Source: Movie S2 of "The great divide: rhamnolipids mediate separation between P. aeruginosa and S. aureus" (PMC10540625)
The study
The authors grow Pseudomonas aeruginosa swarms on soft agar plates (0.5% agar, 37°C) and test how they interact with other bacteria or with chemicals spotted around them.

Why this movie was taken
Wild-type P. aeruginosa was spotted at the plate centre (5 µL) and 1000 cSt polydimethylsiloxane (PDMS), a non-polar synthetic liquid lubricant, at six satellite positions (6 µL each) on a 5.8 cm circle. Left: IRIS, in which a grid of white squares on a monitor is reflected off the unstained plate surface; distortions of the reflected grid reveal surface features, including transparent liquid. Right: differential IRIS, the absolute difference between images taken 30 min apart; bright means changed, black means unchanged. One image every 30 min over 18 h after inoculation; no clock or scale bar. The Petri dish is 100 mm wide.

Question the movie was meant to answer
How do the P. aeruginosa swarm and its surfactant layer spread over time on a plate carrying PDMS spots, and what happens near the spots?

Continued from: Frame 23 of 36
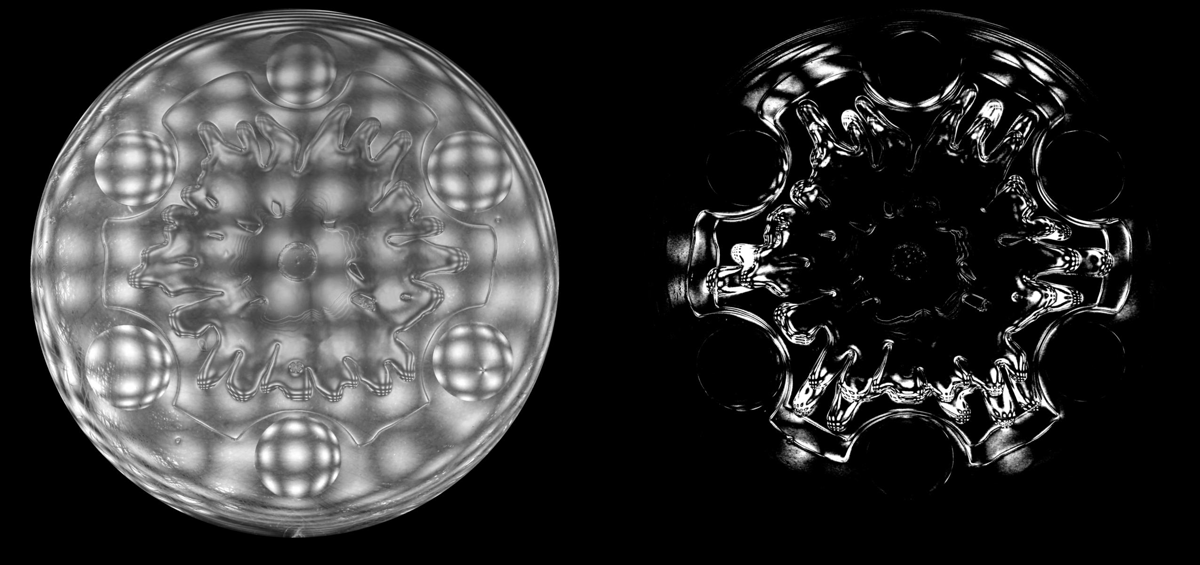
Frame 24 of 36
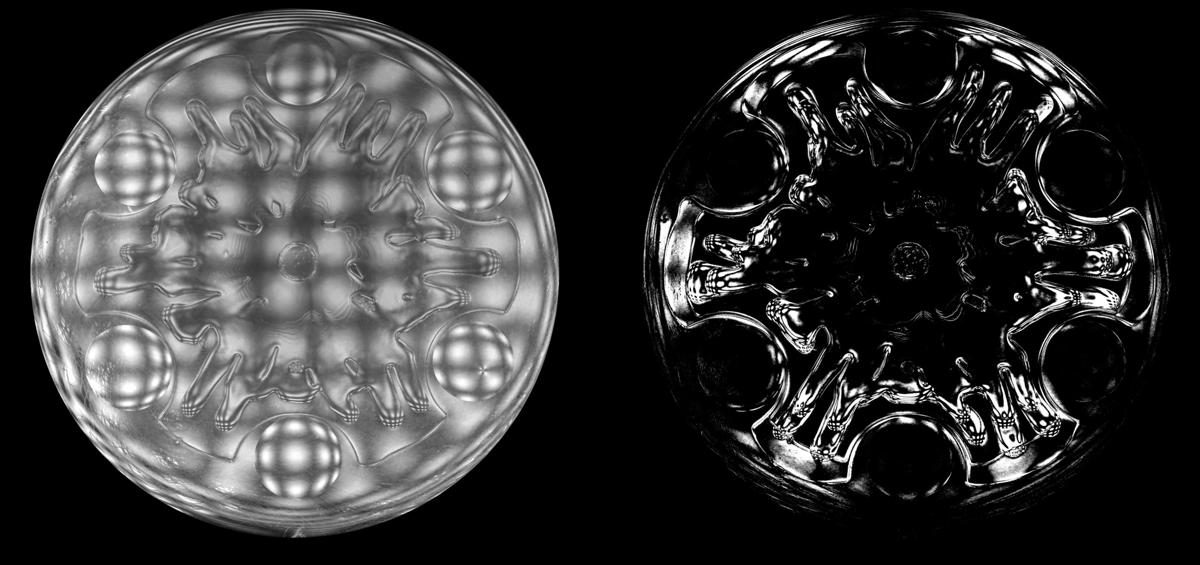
The swarm's expansion is now channelled into all six gaps between the PDMS spots, where two or three long tendrils advance about 4–5 mm in half an hour. The film ahead of them gains a little less, about 3.5–4 mm, so the rim's lead shrinks to roughly 2.5–4 mm. Facing the bottom spot, the front is almost stationary, and the cleft opposite the top spot persists. This strengthens the redirection reading: fluid and cells probably feed the tips that still have a surface-tension gradient ahead, starving those facing the oil.

The film has not stopped completely opposite the oil. It creeps inward at about 1 mm per hour, touches the visible edge of the upper-left spot and lies within about 0.5 mm of several others. The stand-off is therefore slow closing rather than a fixed limit. The bright arcs on the swarm-facing margins in the differential fit this creep; a small lighting change could add to them.

The film's corners flare past the spots' sides, and its rim is nearing the dish wall, while most of the interior stays quiet.

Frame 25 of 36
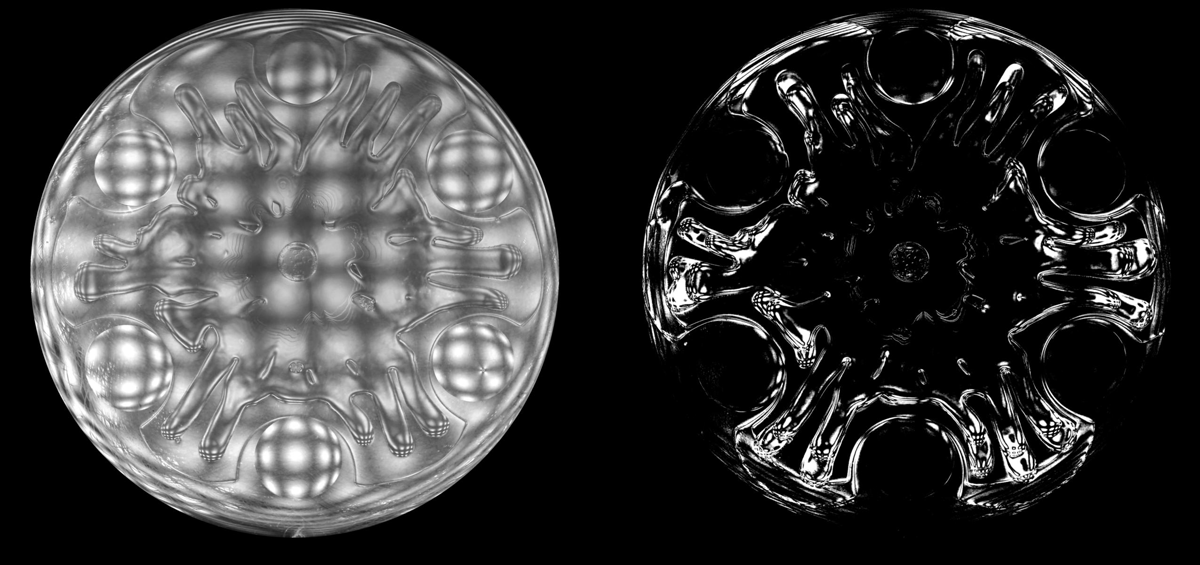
The swarm keeps feeding its tendrils into the gaps, and its surfactant film is now running out of fresh gel. In the side gaps and beside the top spot, the rim has reached or nearly reached the dish wall; in the bottom gaps it is close behind. Rhamnolipids and HAAs can no longer spread much farther outward there, so the gradient ahead of the cells will probably weaken.

The tendrils have not stopped. Those flanking the bottom spot still gain about 5 mm in half an hour, while those in the side gaps gain only about 3 mm, down from the earlier surge, an early hint of slowing. Neighbours run outward side by side without merging, probably because each tip draws fluid and cells from a shared supply.

The film now touches, or almost touches, the swarm-facing edge of most spots and reaches along their sides, but does not cross the oil. The bacterial front opposite the bottom spot remains an almost stationary arch about 3 mm short of it. Contact with surfactant has thus not drawn the cells onto the oil.

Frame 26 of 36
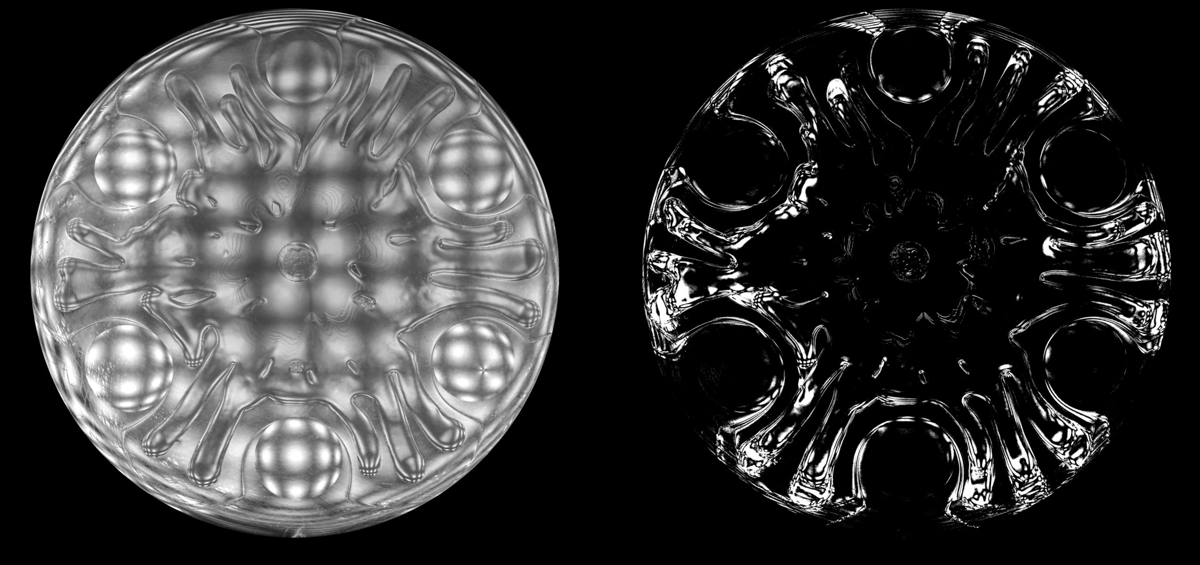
The swarm's film has now used up nearly all the open gel in the gaps. Beside the bottom spot, the last places it was still advancing, its corners have reached or almost reached the dish wall. Along the swarm-facing side of most spots the film now lies against the oil itself, and the visible oil has stopped spreading there. Rhamnolipids and HAAs have not yet closed in behind the oil: each spot still sits in a bay open toward the wall, about 16 mm wide at the bottom spot, but the bay's sides are moving in.

The bacteria keep advancing over this wetted gel, but their leading tips beside the bottom spot are slowing, from about 5 to about 3.5–4 mm in half an hour, and in the side gaps they come close to the wall. That strengthens the hint of slowing, probably because the surface-tension gradient ahead is fading, although the wall's meniscus could contribute. Cells and fluid evidently still reach the tips.

Opposite the bottom spot the bacterial front remains stalled. Beside the lower-left spot, a short tendril curves around the oil toward its neighbour and may join it.

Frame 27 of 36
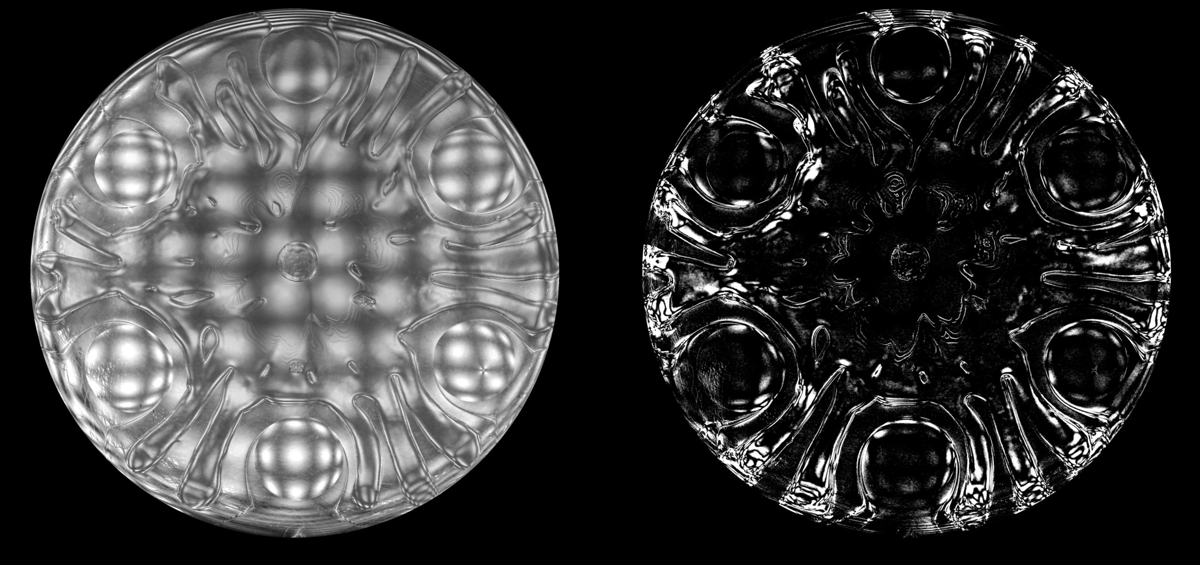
The swarm is running out of room: its leading tendrils have reached or nearly reached the dish wall in the side gaps. Beside the bottom spot, the foremost tips gain only about 2 mm and stop within a millimetre or two of the wall, while a trailing neighbour still gains about 4 mm. Cells and fluid therefore still reach the tips after the film has covered the open gel, probably through the already wetted surface, with growth and a residual gradient helping.

Beside the lower-left spot, the curving tendril has joined its neighbour, enclosing a teardrop-shaped gap and confirming the merger I suggested. Bacteria now form a more continuous front around that oil, as though fluid turned aside by the PDMS feeds sideways growth, but the bottom-facing front remains stalled.

The film itself keeps closing in. Its edges curl behind the oil along the wall, and the bay behind the bottom spot narrows from about 16 to 11 mm. The PDMS delays the film rather than excluding it from the gel beyond. Brightening inside the oil and along old lobe outlines comes with a drop in lighting, so it is probably not renewed activity.

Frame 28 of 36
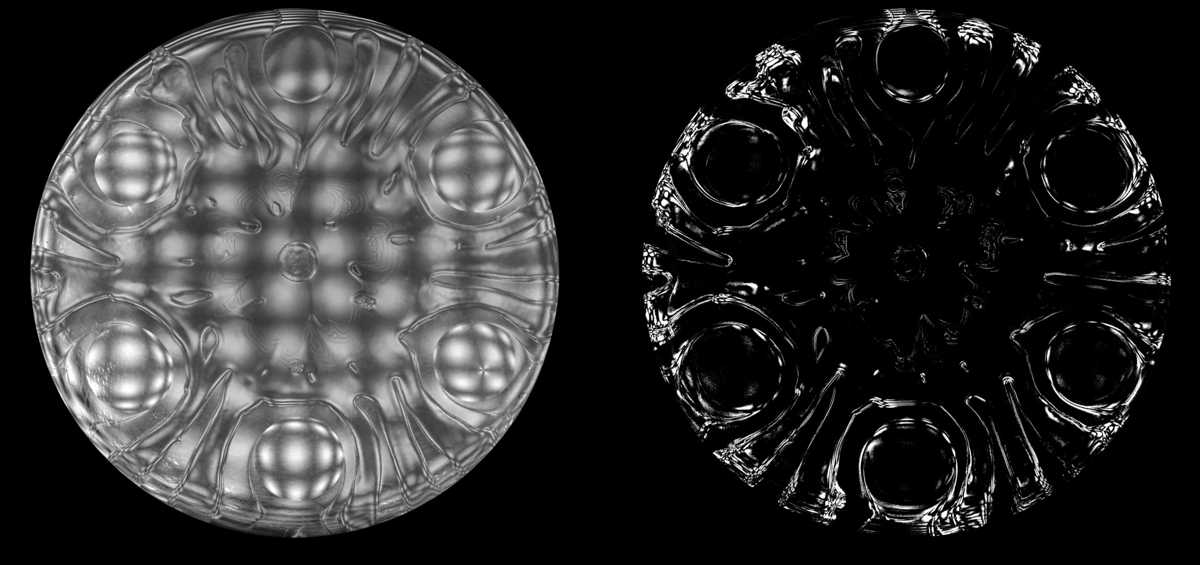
The swarm has almost run out of room to extend, so its remaining activity is shifting from forward advance to filling in at the periphery. Leading tendrils in the side gaps now meet the wall, and those beside the bottom spot have reached or nearly reached it. Change concentrates in patches along the wall, probably where arriving cells and liquid pile up against the meniscus.

Neighbouring tendrils have begun to join: in the right-hand gap, the inner end of a narrow cleft has closed outward by several millimetres. Blocked ahead, fluid and cells probably spread sideways instead. Other clefts persist, including the long one beside it, so merging is only partial.

The film is now wrapping around the oil. Its edges approach each other behind every spot, leaving openings of about 9 mm at the bottom spot and 6 mm at the top one. On the swarm-facing side the oil margin has begun to draw back instead of spreading. Surfactant probably lowers the tension of the surrounding wet gel, so the oil no longer gains by spreading over it. The bacterial arch facing the bottom spot has not moved.

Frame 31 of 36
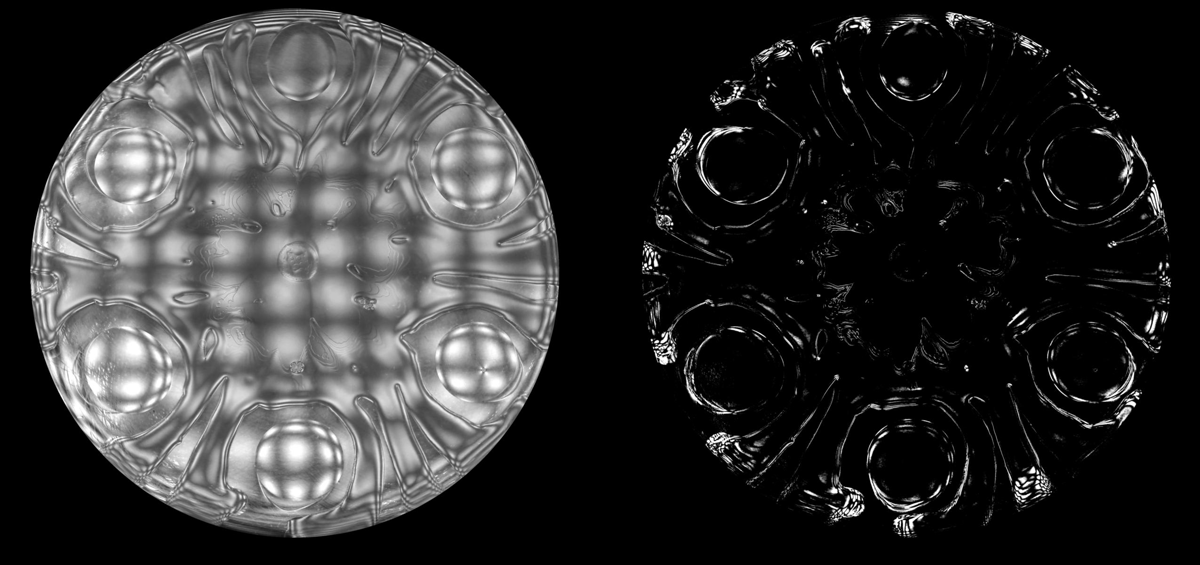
The surfactant film has now closed behind all six PDMS spots, within about the first hour of this interval, leaving each drop an island inside a film-free pocket. Since closing, the pocket has shrunk toward the oil's wall-facing edge. The film went around the oil along the wall rather than across it, so the barrier has been outflanked. The swarm-facing oil margins keep drawing back, by roughly 0.5 mm since the film touched them, probably because surfactant-covered gel is no longer favourable for oil to spread on.

The swarm has essentially stopped extending outward, and its remaining movement is mostly sideways along the dish wall. Patches of change there break up into smaller foci, and beside the two left-hand spots these shift a few millimetres toward the gel behind the oil, perhaps carrying cells.

Filling-in also continues, but slowly. In the right-hand gap the short cleft retreats a little farther, and near the upper-left spot the uneven front smooths into a continuous curve around the oil. The long clefts in both side gaps persist. The bacterial arch facing the bottom spot stays put, about 3 mm from the oil. Faint interior change could be late growth or drying.

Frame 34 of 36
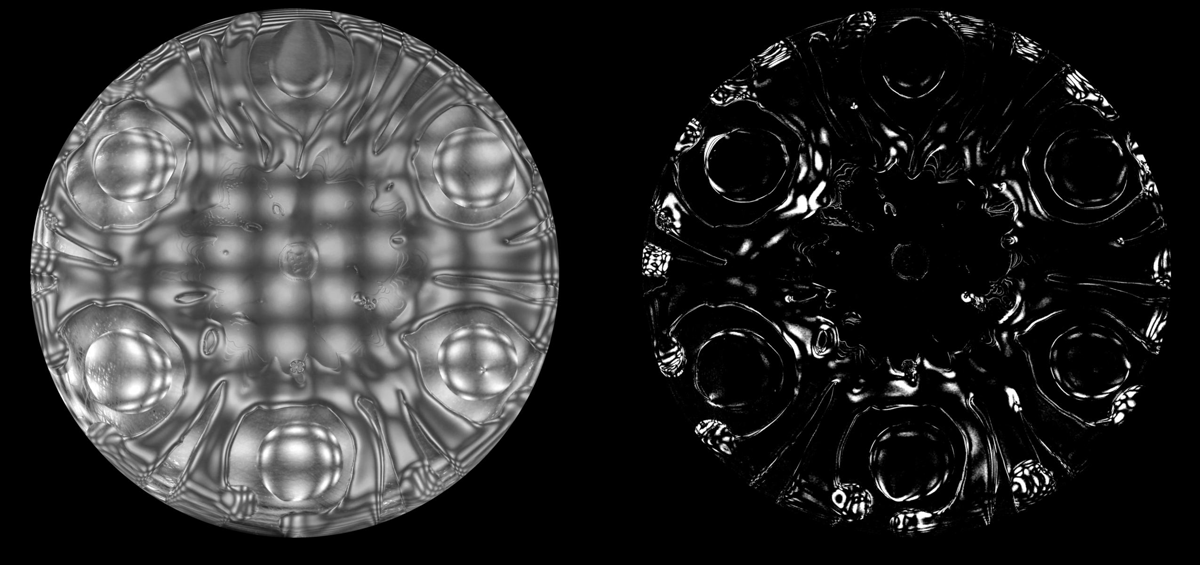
The swarm is no longer gaining ground but is still rearranging its liquid layer from within. Over these 1.5 h the fine contours in the interior shift about 2 mm outward, widening the quiet centre to nearly 30 mm. Just beyond them, broad patches of change build up in the band behind the oil-facing fronts, faint at first and strong by the end. The older centre is probably thinning and flattening as fluid drains outward, dries or returns to the gel, while fluid swells the outer band. This favours fluid redistribution over the uniform late growth I considered earlier, although growth or matrix secretion could contribute.

The extra fluid does not carry cells to the oil: the arch facing the bottom spot barely moves and the long clefts persist. The surfactant film, however, has closed up against most of the oil perimeter, and the swarm-facing margins have withdrawn further. The top drop is drawn out toward the wall, probably because surfactant displaces the oil into the meniscus. Textured liquid mounds along the wall stay mostly in place, some of them now behind the bottom spot.

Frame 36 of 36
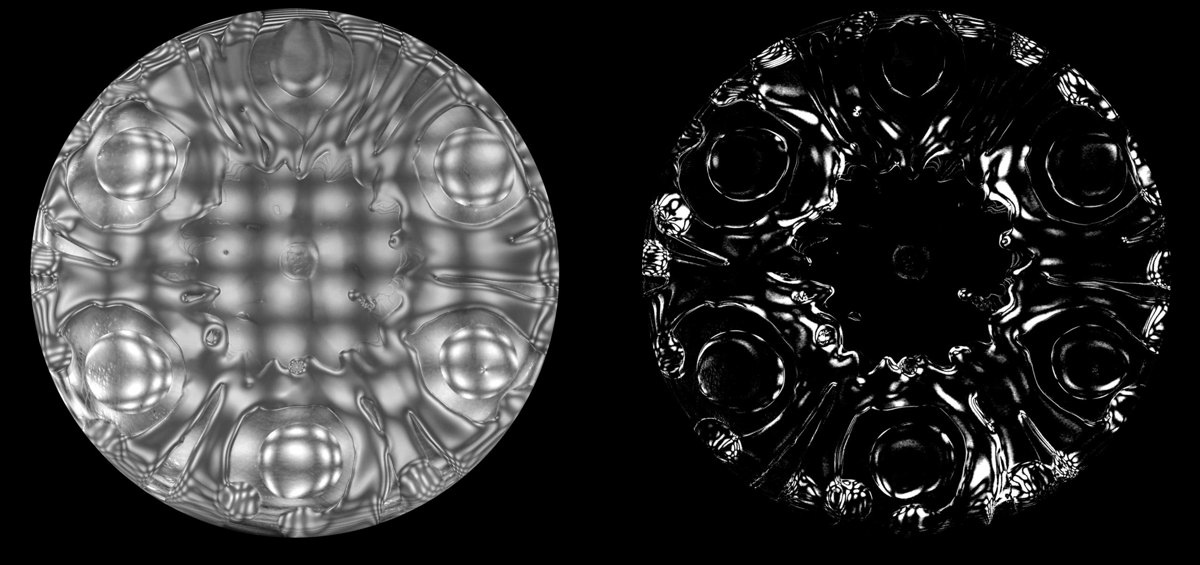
The swarm's outer layer is now separating from its old centre, and fluid redistribution has sped up. The faint interior contours sharpen within the hour into one scalloped boundary around a quiet zone roughly 30 mm wide, whose almost undistorted grid shows a flat, probably thin film. Outside it, change spreads into radial streaks reaching toward the wall. Fluid is probably draining outward, leaving a receding edge. Drying or uptake by the gel could help thin the centre, but bacteria there may still be alive and active.

The outward flow also disturbs the gaps: beside the bottom spot, one long cleft is distorted and displaced sideways, so those clefts are less stable than I suggested. A small enclosed hollow near the lower-left spot contracts and rounds up, as if surrounding fluid closes in. Liquid mounds persist along the wall.

The bacterial fronts facing the PDMS still barely move and stay about 2–3 mm from the oil. The drops are now surrounded by surfactant film, and their swarm-facing edges lie about 1–1.5 mm behind where the film first met them. The oil thus keeps the cells off while itself giving way to the surfactant.

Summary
*Pseudomonas aeruginosa* probably multiplied at the inoculum site for about 3 h, after an early rim of liquid crept out and nearly stalled. A rough, probably cell-rich zone then broke out behind a transparent rim that began moving again, as expected if secreted rhamnolipids and HAAs wet the gel before cells occupy it. The film sped up from about 1 to 3–4 mm per hour by 7–9 h, while the bacterial edge repeatedly fingered, merged and split. Growth, water drawn from the gel and surface-tension gradients probably drove this together. Sizes take the 5.8 cm spot circle as the scale.

From about 10 h the film slowed opposite each PDMS spot and accelerated to 5–8 mm per hour through the gaps. Tendrils followed from about 11 h. The film reached the dish wall at about 12–12.5 h and leading tendrils at about 13 h. Meanwhile the film crept up to the oil (from about 11.5 h) and closed behind all six drops by about 14.5 h, and the oil edges drew back. By 16–17.5 h, fluid redistribution left a flat centre with a scalloped edge. The oil remained uncolonised.

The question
The movie answers this clearly for the spreading pattern. The film expands nearly symmetrically, ahead of the cells, until it nears the oil (frames 10–20). It then slows 1–2 mm short of the visible PDMS edges and forms six concave arcs while advancing between them (21–25). Tendrils are channelled into those gaps, while fronts facing the oil stall about 3 mm or less from it (23–27). The film's stand-off is temporary: it touches the oil (24–27), wraps around it along the wall (27–30) and pushes its edge back about 1–1.5 mm (to 36). Neither film nor cells cross the oil. PDMS thus delays and deflects the film and lastingly deflects the cells, with no evident long-range effect. In the study's other movies, satellites of the Δ*rhlAB* mutant do not hold the film off, whereas *S. aureus* or tobramycin-treated *P. aeruginosa* do, so a drop alone is not enough. The mechanism is only partly answered: this plate does not separate lost surface-tension gradients from physical blocking or direct effects on cells.

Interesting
1. A faint ring spreads about 2 mm beyond each visible oil edge before the film arrives, and the film slows about where it has reached. It may be a thin oil skin or deformed gel. The ring and its position are measured; its nature is a guess. Dyed PDMS or ellipsometry could reveal it, and lubricants of different surface tension or viscosity could separate the mechanisms.

2. The oil spreads slowly until the film touches it, then its swarm-facing edge retreats. Rhamnolipids probably lower the tension of the wet gel until oil no longer spreads on it. The reversal is clear; the cause is not. Adding purified rhamnolipid to PDMS spots without bacteria would test it, with an *rhlA* mutant swarm as control.

3. Late on, the centre flattens behind a scalloped, apparently receding edge while liquid mounds persist at the wall. The swarm may drain outward, or the old centre may dry or lose fluid to the gel. Redistribution is likely; whether cells move with it is unknown. Fluorescent cells, tracer beads and optical coherence tomography could distinguish these, and a larger or PDMS-free plate would show whether the wall or oil triggers it.

